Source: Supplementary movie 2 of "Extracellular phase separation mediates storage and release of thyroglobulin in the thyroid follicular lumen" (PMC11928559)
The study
The authors test in a cell-free system how purified human thyroglobulin (Tg), the precursor protein of thyroid hormones, behaves at different protein and salt concentrations with a crowding agent, and separately stain cultured thyroid follicles.

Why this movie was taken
It tests how freshly formed Tg condensates respond to dilution; a separate movie tests 1-h-old ones. There are no cells. Green is Tg labelled with Alexa Fluor 488, so brighter means more labelled Tg. The 10 µL sample held 10 µM Tg, 250 mM KI and 4% w/v PEG 20k in 50 mM HEPES, pH 7.5, in an imaging chamber. Within 1 min of condensate formation, 10 µL of buffer was added, halving all concentrations; this is time 0 in the paper. Single-panel confocal view, scale bar 100 µm. No clock is printed, the frame interval is not stated, and it is unsure which frame corresponds to buffer addition. The black lower part of the final frame appears to be an incomplete scan.

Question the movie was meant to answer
What, if anything, happens to fresh Tg condensates after the surrounding solution is diluted, when, and in which part of each condensate?

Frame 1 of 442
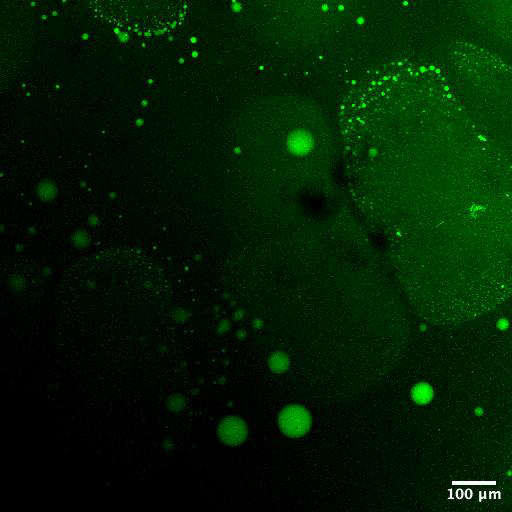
Thyroglobulin is the large dimeric glycoprotein that thyroid follicles secrete into their lumen and store, extremely concentrated, as colloid until it is taken up and cut to release hormone. Here the purified protein is on its own with KI and the crowder PEG, which favours protein-protein contacts by excluded volume, so Tg can separate into a dense phase surrounded by a Tg-poor solution. Halving Tg, salt and crowder together tests how reversible those contacts are: weakly held, fresh condensates should lose Tg until the two phases rebalance or the dense one disappears, whereas tightly bonded ones should persist or loosen only slowly.

At this point Tg is clearly concentrated in condensates. The largest isolated ones, about 50-75 µm across, are round, smooth-edged and evenly filled, with no visible cavities; that roundness suggests surface tension shaped a liquid, though it doesn't prove they are still fluid. Many smaller condensates lie among them. Broad, faintly labelled domains hundreds of micrometres wide carry fine Tg droplets along their margins, and one holds irregular clumps; these may be surface-spread Tg or incompletely mixed solution. Differences in focus and uneven illumination mean dimmer condensates need not contain less Tg. Whether buffer has already arrived is unknown.

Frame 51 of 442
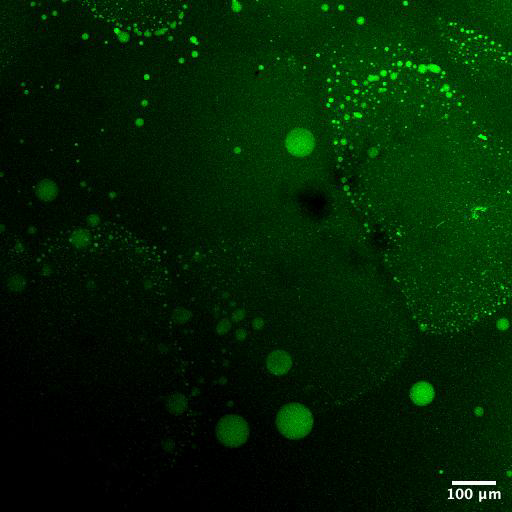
The Tg condensates are swelling while still behaving as liquids. The large isolated ones gradually widen by roughly 10-20% in diameter, stay round and become dimmer inside. In the largest, the dimming of about a quarter is what that much added volume would cause, so water has probably entered and loosened the Tg network, and buffer has probably already arrived. Flattening on the glass, a focus shift or bleaching could contribute. Most interiors stay even, without visible cavities; only the mid-sized condensate beside the largest is now slightly paler at its centre than near its edge. None clearly shows net loss of Tg beyond dilution.

Along the margin of the largest pale domain, droplets enlarge, neighbours touch and merge, and new small droplets appear there and along the other domain edges. One row of three becomes a single elongated body that has not yet rounded up, so Tg flows but is viscous or held by the surface. Merging cannot explain the wider isolated condensates, which kept their places without partners.

The pale domain around the central condensate loses its edge and other margins creep outward, which favours mixing solution over a fixed Tg film there. The irregular clump persists.

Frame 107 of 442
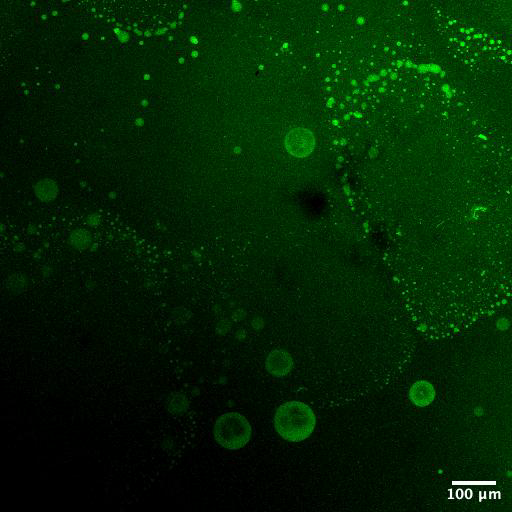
The large Tg condensates are now separating internally: Tg-poor cavities open in their interiors while a Tg-rich rim persists. The mid-sized condensate beside the largest goes first, its centre paling steadily. The others follow within a short stretch near the end of the interval: the neighbour of the largest and the small bright one, the condensate nearest the largest pale domain, which turns mottled, and the largest itself, whose patches are dark and irregular. The order does not follow size, so each body's surroundings or its depth in the optical section may also matter. Simple dissolution would erode the edge first, yet the outlines stay round, and the biggest condensates widen by another 10-15%. Their rims dim about as much as swelling predicts, so so far the excess loss is in the core.

Probably water enters and KI and PEG equilibrate faster than bulky Tg can leave, so the interior becomes unstable and demixes into dilute pockets and denser Tg. The smallest isolated condensates dim without resolvable cavities. A stiffer skin could also retain the rim, but this movie doesn't test that. Bleaching alone would not produce such patches.

Along the pale domains, droplets still enlarge and merge, and new ones line the edge of a neighbouring domain, so Tg there remains fluid and some regions still favour condensation, consistent with uneven mixing.

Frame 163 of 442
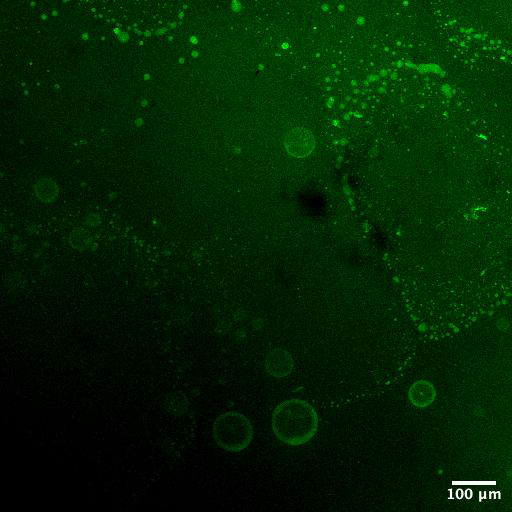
The large Tg condensates are turning into hollow shells and are already losing Tg. In the biggest, the separate Tg-poor patches spread and join into one lumen crossed by faint strands, leaving a thin Tg-rich rim, while its diameter grows by roughly another 15%, to about 105 µm. The small bright one clears as a ring around a persistent central Tg speck. Probably the dilute pockets coalesce as the intervening Tg drains toward the rim or out of the body, while water drawn in by trapped solute inflates the shell. In DNA droplets, solute trapped in vacuoles is thought to swell them in a similar way (PMC10275875).

Widening alone would thin the interior by only about a third, too little for the near-background lumen. Yet the rim gets dimmer rather than brighter, by about 40%, and the label summed across the largest body falls by a similar fraction. Swelling out of the optical section and bleaching, judged from the largest irregular clump (about 15% dimmer), explain only part of that, so Tg has probably escaped.

Fainter condensates fade more evenly, keeping a slight rim, and the small clustered ones nearly vanish, as expected if they are dissolving. Along the largest pale domain, the fused droplets form a smoother elongated body that held its brightness longer than the isolated condensates did, but now pales by about a third, so dilution has probably reached it later.

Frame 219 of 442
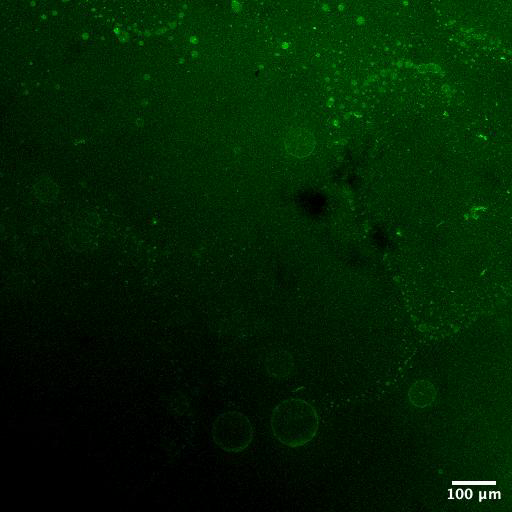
The condensates keep dissolving: Tg leaves the shells faster than they change shape. The largest shell widens by only about 4% more, so inflation has nearly stopped, yet its rim loses roughly half its signal while staying round and mostly continuous. An ordinary shrinking droplet would pull its edge inward; fading at nearly constant size suggests that the remaining Tg network is thinning in place, perhaps held by a skin or by contact with the glass. The small bright shell loses most of its rim, but the speck at its centre remains and now looks like a short fleck, so it is probably denser, less reversible Tg, or material in or under the condensate. The fainter condensates are reduced to barely visible outlines.

Bleaching cannot explain most of this, because the largest irregular clump dims by only about a tenth beside the fading condensates. It probably holds more tightly bonded Tg, possibly an aggregate.

Droplets along the largest pale domain have stopped growing and fade quickly, and the fused elongated body loses about two thirds of its signal, paling inside while keeping a faint edge. They were delayed rather than spared, probably because dilution reached them later. Several compact droplets farther off persist, although they too have dimmed.

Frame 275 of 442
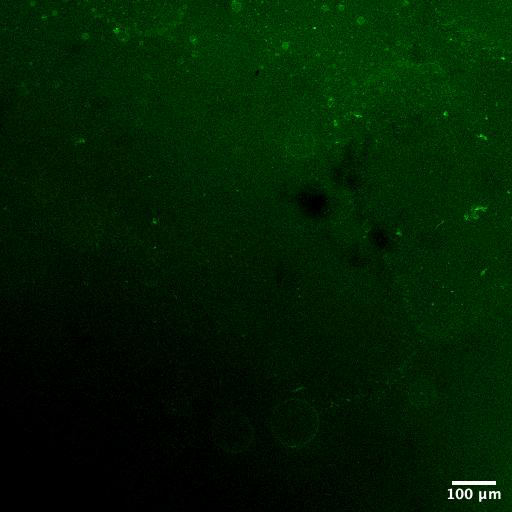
Dissolution is nearly complete across the field, and even the Tg-rich rims prove reversible. The largest shell is now a faint, broken ring at essentially unchanged diameter, about 110-115 µm. Its neighbour and the smaller shells are barely above background, having faded steadily without collapsing or bursting. Whatever held the rim was therefore not a permanent skin: its Tg contacts probably loosen as KI, PEG and Tg even out, and the freed protein diffuses away. Shells of different sizes each lose about two thirds of their remaining rim signal in this interval, so the largest stays visible longest mainly because it started it brighter against a dark surround, not because it releases Tg at a clearly slower pace. The similar pace fits a change in the shared solution setting the rate.

Along the largest pale domain, droplets and the fused body fade in place and the margin dissolves, supporting delayed rather than absent dilution. The compact droplets farther off keep paling, but several remain. The largest irregular clump barely dims, as does the fleck left where the small bright shell was, so bleaching alone is unlikely to explain the loss; their Tg resists this dilution, as expected of aggregates, although composition isn't tested here.

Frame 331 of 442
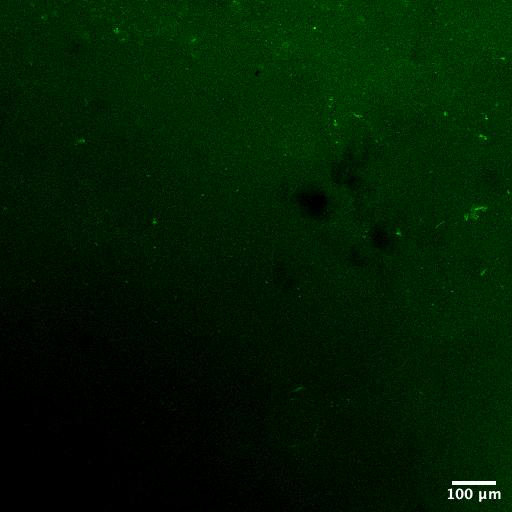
Tg has now returned almost entirely to solution, so the condensed state of these fresh bodies is essentially reversible. The smaller of the two neighbouring shells disappears from view first, and the largest then fades to at most a trace of rim at its old diameter, without shrinking or collapsing. Because both rims lose a similar fraction of their signal, that order reflects mainly the brighter rim of the larger shell at the start of this interval. The rim was the last part to go, but only a slow-releasing remnant: its contacts probably loosened until the Tg dispersed.

The compact droplets farther off, which had outlasted most others, pale in place to faint smudges, some with a small fleck left inside, and the last domain margins blend into the diffuse Tg signal. Their late loss again suggests that dilution spread unevenly, although denser packing could also have delayed them.

The irregular clumps keep their shape and much of their brightness beside the vanished droplets, and the short fleck inside the former small bright shell also stays. They are probably aggregates with stronger contacts, a small fraction that this dilution does not reverse.

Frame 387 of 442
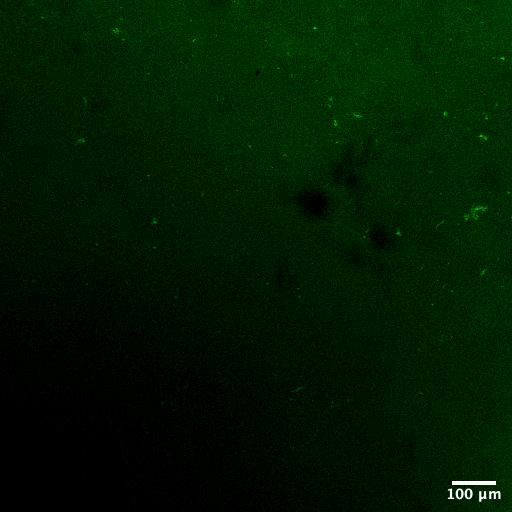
The system has settled: Tg stays dispersed, and no condensates re-form. Only the end of dissolution is still visible, as the faint smudges left by the compact, late droplets sink into the diffuse Tg signal. That signal otherwise barely changes, as expected if the halved Tg, KI and PEG concentrations now lie outside the conditions that support condensation, rather than dissolution being a passing effect of uneven mixing.

The irregular clumps and small flecks keep their places, shapes and most of their brightness. Tg this persistent is probably aggregated or stuck to the glass, exchanging little with the solution, although the movie cannot show whether it would dissolve more slowly over longer times.

The stationary dark patches neither fill in nor shift. Tg-poor pockets open to the solution should fill by diffusion, so these are more likely shadows or obstructions than remnants of the hollow condensates.

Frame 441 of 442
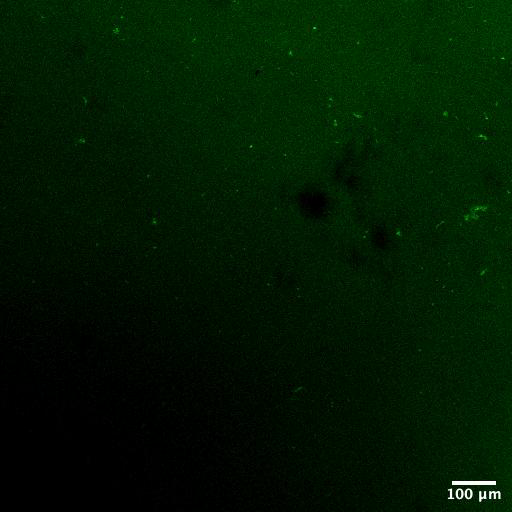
Thyroglobulin stays dissolved to the end of the recording, with no condensate re-forming and no further structural loss. The diffuse Tg signal slips by only about 5%, in step with the irregular clumps, as slow bleaching would do, so the dispersed Tg has probably reached a stable one-phase state. The clumps also keep their outlines, so this residual Tg exchanges little with the solution on this timescale. A few flecks look slightly brighter or dimmer, more likely from small focus changes than from growth or release.

Across the whole movie, fresh Tg bodies swelled, the larger ones opened cavities inside and became hollow shells while their rims were already paling, and the rims were then lost in place. The interior therefore gave way before the periphery, but both were reversible. That fits weak contacts in young condensates. In thyroid colloid, by contrast, stored Tg is known to become covalently cross-linked (PMC5870035); whether ageing alone strengthens these condensates is a question for the 1-h-old sample.

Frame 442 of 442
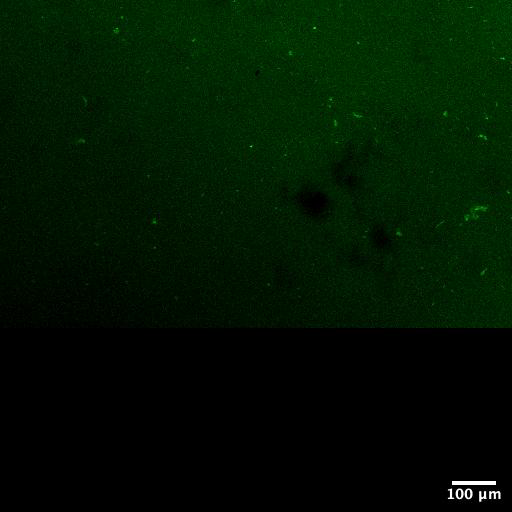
Thyroglobulin does not visibly change over this last step: it stays dispersed in the scanned part of the field, no condensate re-forms, and the irregular clumps keep their places and outlines. Slight differences in the flecks are no larger than the usual flicker. The abrupt loss of signal across the rest of the field is an unfinished scan, so it says nothing about Tg there.

The end state therefore stands: the fresh condensates dissolved from the interior outward, leaving only a small clumped fraction that resisted dilution. Because Tg, KI and PEG were all halved together, the movie cannot show which of them the condensates depended on most.

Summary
Thyroglobulin (Tg) separates into dense condensates when weak contacts, favoured here by crowding PEG, outweigh its tendency to disperse. Halving Tg, KI and PEG together shifts that balance. Times are frame numbers, because the interval and the moment of buffer addition are unknown.

At frame 1 the condensates were round and evenly filled. By frame 51 they had swollen by 10-20% and dimmed about as swelling predicts, while droplets along the pale domains multiplied and merged like liquid. A paler centre appeared in one mid-sized body by about frame 51 and cavities in the other large bodies by about frames 85-100; by frame 163 these had joined into a lumen inside a Tg-rich rim in the biggest. The largest condensate widened from about 76 to 110-113 µm. Its rim lost about 40% of its signal between frames 107 and 163, while still widening, and then faded at nearly constant diameter. Rims were faint rings at 275 and almost gone by 331. Tg then stayed dispersed to frame 442, apart from irregular clumps and flecks.

Probably small solutes and water equilibrated faster than bulky Tg could leave, so the interior demixed before the rim released its protein.

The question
Fresh Tg condensates swell, hollow from within and then dissolve. Loss begins in the interior (frames 51-107), which clears to a lumen by 163 in the biggest. The periphery persists longest, paling from about 107 and fading in place at 163-275, with at most a trace by 331. Nothing re-forms by 387-442. Small or faint condensates fade more evenly, mostly without resolvable cavities.

The movie answers what happens and where clearly for the larger condensates, but when only partly: the order is secure, the minutes are not. It does not show why the interior goes first or which diluted component matters. Bleaching adds to the dimming but cannot explain it: the largest clump loses about half its signal over the whole movie, the rims nearly all of it. In the companion recording of 1-h-old condensates, far smaller bodies crowd the field; they too fade, leaving more persistent flecks, and I saw no hollow shells. The different sizes prevent a clean test of age.

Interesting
First, the rims fade at nearly constant diameter instead of shrinking, and shells of different sizes lose similar fractions (about two thirds between 219 and 275). A stiffer or more concentrated Tg skin, or attachment to glass, could hold them, while the shared solution sets the pace. I am sure of the pattern, unsure of the cause. Photobleaching recovery in rim versus core, z-stacks and passivated glass would help separate these.

Second, droplets along the pale domains appear, grow and merge while isolated condensates swell and begin to hollow (1-107), then pale and dissolve too. Uneven mixing may briefly favour condensation there. I am moderately confident; microfluidic dilution with labelled PEG or a flow tracer would test it.

Third, some irregular clumps survive throughout, and flecks remain where droplets dissolved, including one at the centre of the former small bright shell. They could be aggregated Tg, residues of droplets, or material that settled or came into focus. Persistence is clear, origin uncertain. Tracking clumps in z-stacks, pre-spinning the Tg, varying the dye fraction, and adding a reducing agent to test for disulfides would distinguish these.

